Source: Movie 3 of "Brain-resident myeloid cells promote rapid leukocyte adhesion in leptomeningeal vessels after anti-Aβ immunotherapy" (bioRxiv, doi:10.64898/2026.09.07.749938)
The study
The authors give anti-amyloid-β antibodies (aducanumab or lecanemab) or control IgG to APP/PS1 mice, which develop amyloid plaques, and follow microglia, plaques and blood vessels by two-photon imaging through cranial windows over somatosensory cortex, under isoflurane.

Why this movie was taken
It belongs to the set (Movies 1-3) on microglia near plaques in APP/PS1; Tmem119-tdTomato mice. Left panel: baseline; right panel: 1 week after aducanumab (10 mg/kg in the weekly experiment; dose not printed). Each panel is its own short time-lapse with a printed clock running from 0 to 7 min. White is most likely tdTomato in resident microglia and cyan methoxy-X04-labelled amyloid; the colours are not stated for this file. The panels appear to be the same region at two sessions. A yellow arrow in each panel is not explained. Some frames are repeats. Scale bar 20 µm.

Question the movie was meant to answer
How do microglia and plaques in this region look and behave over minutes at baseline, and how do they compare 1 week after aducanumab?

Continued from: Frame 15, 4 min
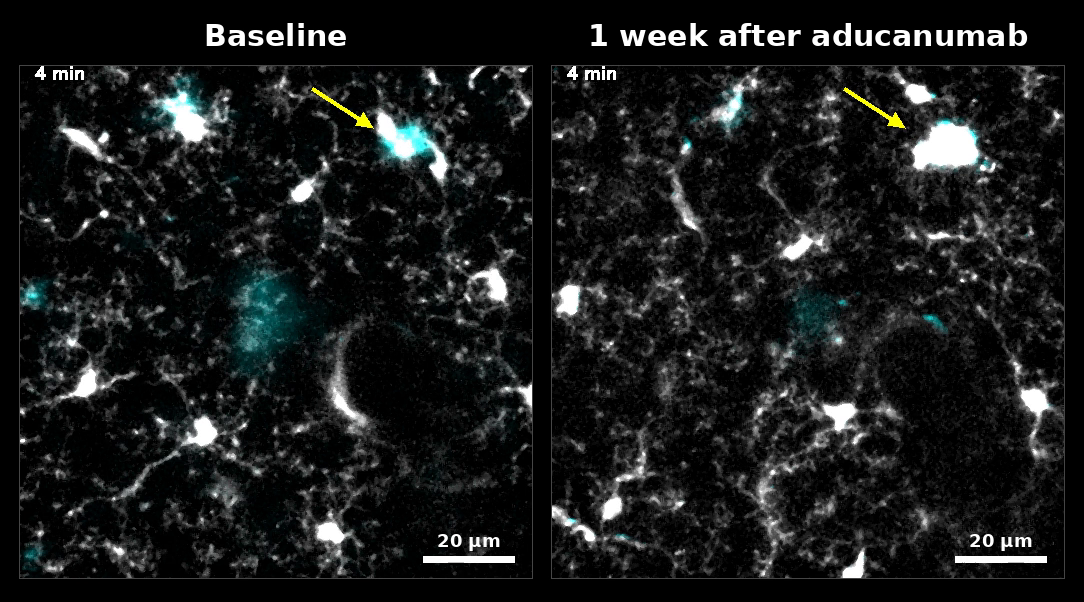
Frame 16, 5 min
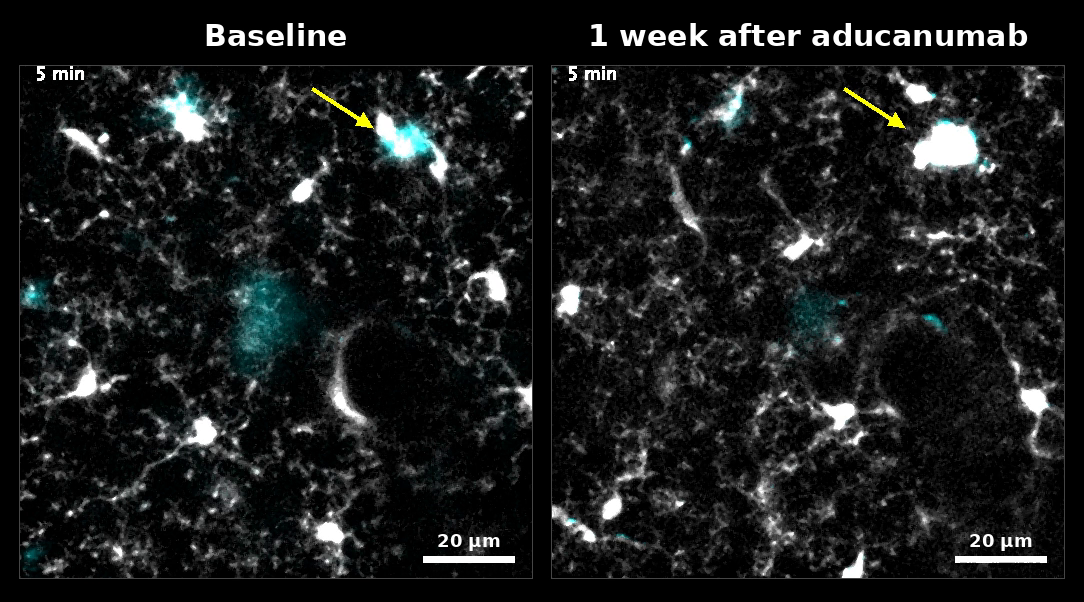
A baseline microglia is now visibly reeling in the process that faced the diffuse plaque. In this replayed minute its tip retreats about 2 µm, and the bright bulb at its base more than doubles, to about 6 µm². Loss at the tip with gain at the base, beside a soma of unchanged brightness, argues against simple loss of focus. The bulb carries no visible methoxy-X04. The curved process that joins this soma to a bright knot stays as it was, so one branch withdraws while another holds. The microglia around the dark space keeps its hook, but the lower side of its loop is now open, and the branch on its upper flank dims.

At the diffuse plaque, the strand crossing the upper part fades as a knot brightens on the edge, and another short process brightens just below the deposit. The microglia probably shift their probing sites around amyloid that keeps its shape.

After aducanumab, the cell between the arrowed and diffuse plaques loses the curled end of its upper branch, while the stem remains. The arrowed envelopment is unchanged.

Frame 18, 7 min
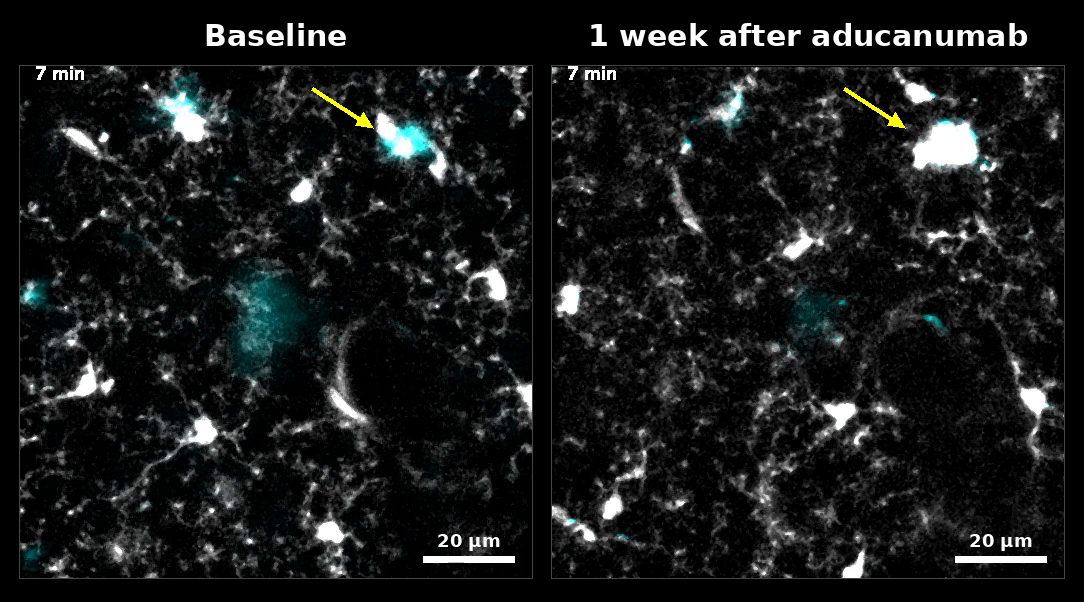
The baseline microglia finishes drawing in its process, as this replay of 5-7 min shows: the strand collapses into a single bulb of about 7 µm² beside the soma by 6 min and is nearly detached in outline by 7 min. The cell between the arrowed and diffuse plaques keeps a short base and bead toward the arrowed plaque, although the outer branch stays faint.

After aducanumab, the short process below the arrowed plaque is already branched at 5 min. Its upright prong brightens by 6 min, and beaded strands toward the dense tdTomato mass become distinct by 7 min, one rising from near the process's other end. The strands are therefore not simply the prong growing onward; they may be separate fine processes that extend or come into focus, and they dim again by 9 min.

The ramified cell beside the vessel meanwhile breaks its vessel-facing arm into beads and shortens it, yet keeps a thin strand toward the diffuse plaque's near edge. This fits selective tip retraction, although thin branches can also look beaded as they leave focus. The amyloid keeps its shape in both sessions, so these rearrangements still bring no visible removal.

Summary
Resident microglia work here on two timescales: somata and plaque-bound cell bodies hold position, while fine processes sample the neuropil and amyloid within minutes. At baseline, microglia flank the arrowed plaque and leave much of its methoxy-X04 amyloid exposed. One week after aducanumab, a dense tdTomato mass about 14 by 10 µm occupies that site with an amyloid rim, and this persists through the printed 0-9 min. The clearest fast event is at baseline: one microglia withdraws a 12.5 µm process to about 4 µm by 7 min, roughly 1.2 µm/min, as its base swells into a bulb. The bulb brightens as the tip is lost, so this is retraction rather than focus drift. Another baseline cell nearly closes a loop around a dark, amyloid-free space by 2 min and loses the loop's lower side after 4 min while its thick hook remains. The treated cell beside the vessel starts with a ring-like arbor and thins it by 9 min. The branched process below the arrowed plaque is present from the start, and its prong brightens to 9 min. Slow focus drift contributes to fainter changes. Later passes replay the same data. In other work, anti-amyloid antibodies drive Fc receptor-mediated uptake (PMC5009806), and lecanemab needs its Fc function to clear plaques (PMC12779577); this movie does not test that.

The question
The movie answers partly. Over minutes, microglia in both sessions keep their somata and remodel fine processes, while plaques keep their shape (compare 0, 4 and 9 min). Turnover looks similar: successive minutes share about half of the fine-process area in each session, and 0 and 9 min share about a quarter at baseline and a third after aducanumab, with noise and drift included. Between sessions, the arrowed plaque changes from partly exposed amyloid to a dense tdTomato mass with amyloid at its rim. The diffuse deposit and the other compact deposit look smaller or fainter, and the latter loses its bright cluster. These differences fit antibody-driven envelopment and clearance. Imperfectly matched depth, different display contrast and saturated tdTomato hiding amyloid remain possible, especially as the bright vessel-hugging cell and most other somata do not match between sessions. In the companion recordings, a plaque 1 week after control IgG keeps its amyloid broadly exposed with only small bright cell bodies on it, whereas a large aducanumab plaque carries more tdTomato than at baseline. These are single regions, and microglia can cluster at plaques without antibody (PMC12779577), so cause is not established.

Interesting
1. A baseline microglia reels one process into a bulb over about 7 min while its other stems stay. It may be recycling membrane into another branch, or bringing something unlabelled back to the soma; the bulb shows no methoxy-X04. I am confident of the retraction, not of its purpose. Faster z-stacks with a membrane or lysosome marker could separate these.

2. A methoxy-X04 crescent sits on the treated session's vessel edge, with a faint but steady trace at the same place at baseline. It could be vascular amyloid seen in a better plane, or amyloid that increased after treatment. I am moderately confident of its position, but not that it is new. Matched stacks with a vessel dye, repeated in control-IgG mice, would test this.

3. Two small baseline deposits at the tissue-field edge seem to be taken over by microglia. After treatment, one site holds a compact tdTomato body with only a sliver of amyloid at its side, and the corner farthest from the arrowed plaque holds a thick process with methoxy-X04 specks along it. Microglia may have covered or ingested these deposits, or merely lie over them. Confidence in uptake is low. Higher-resolution stacks followed by CD68 staining could show whether the specks lie inside lysosomes.

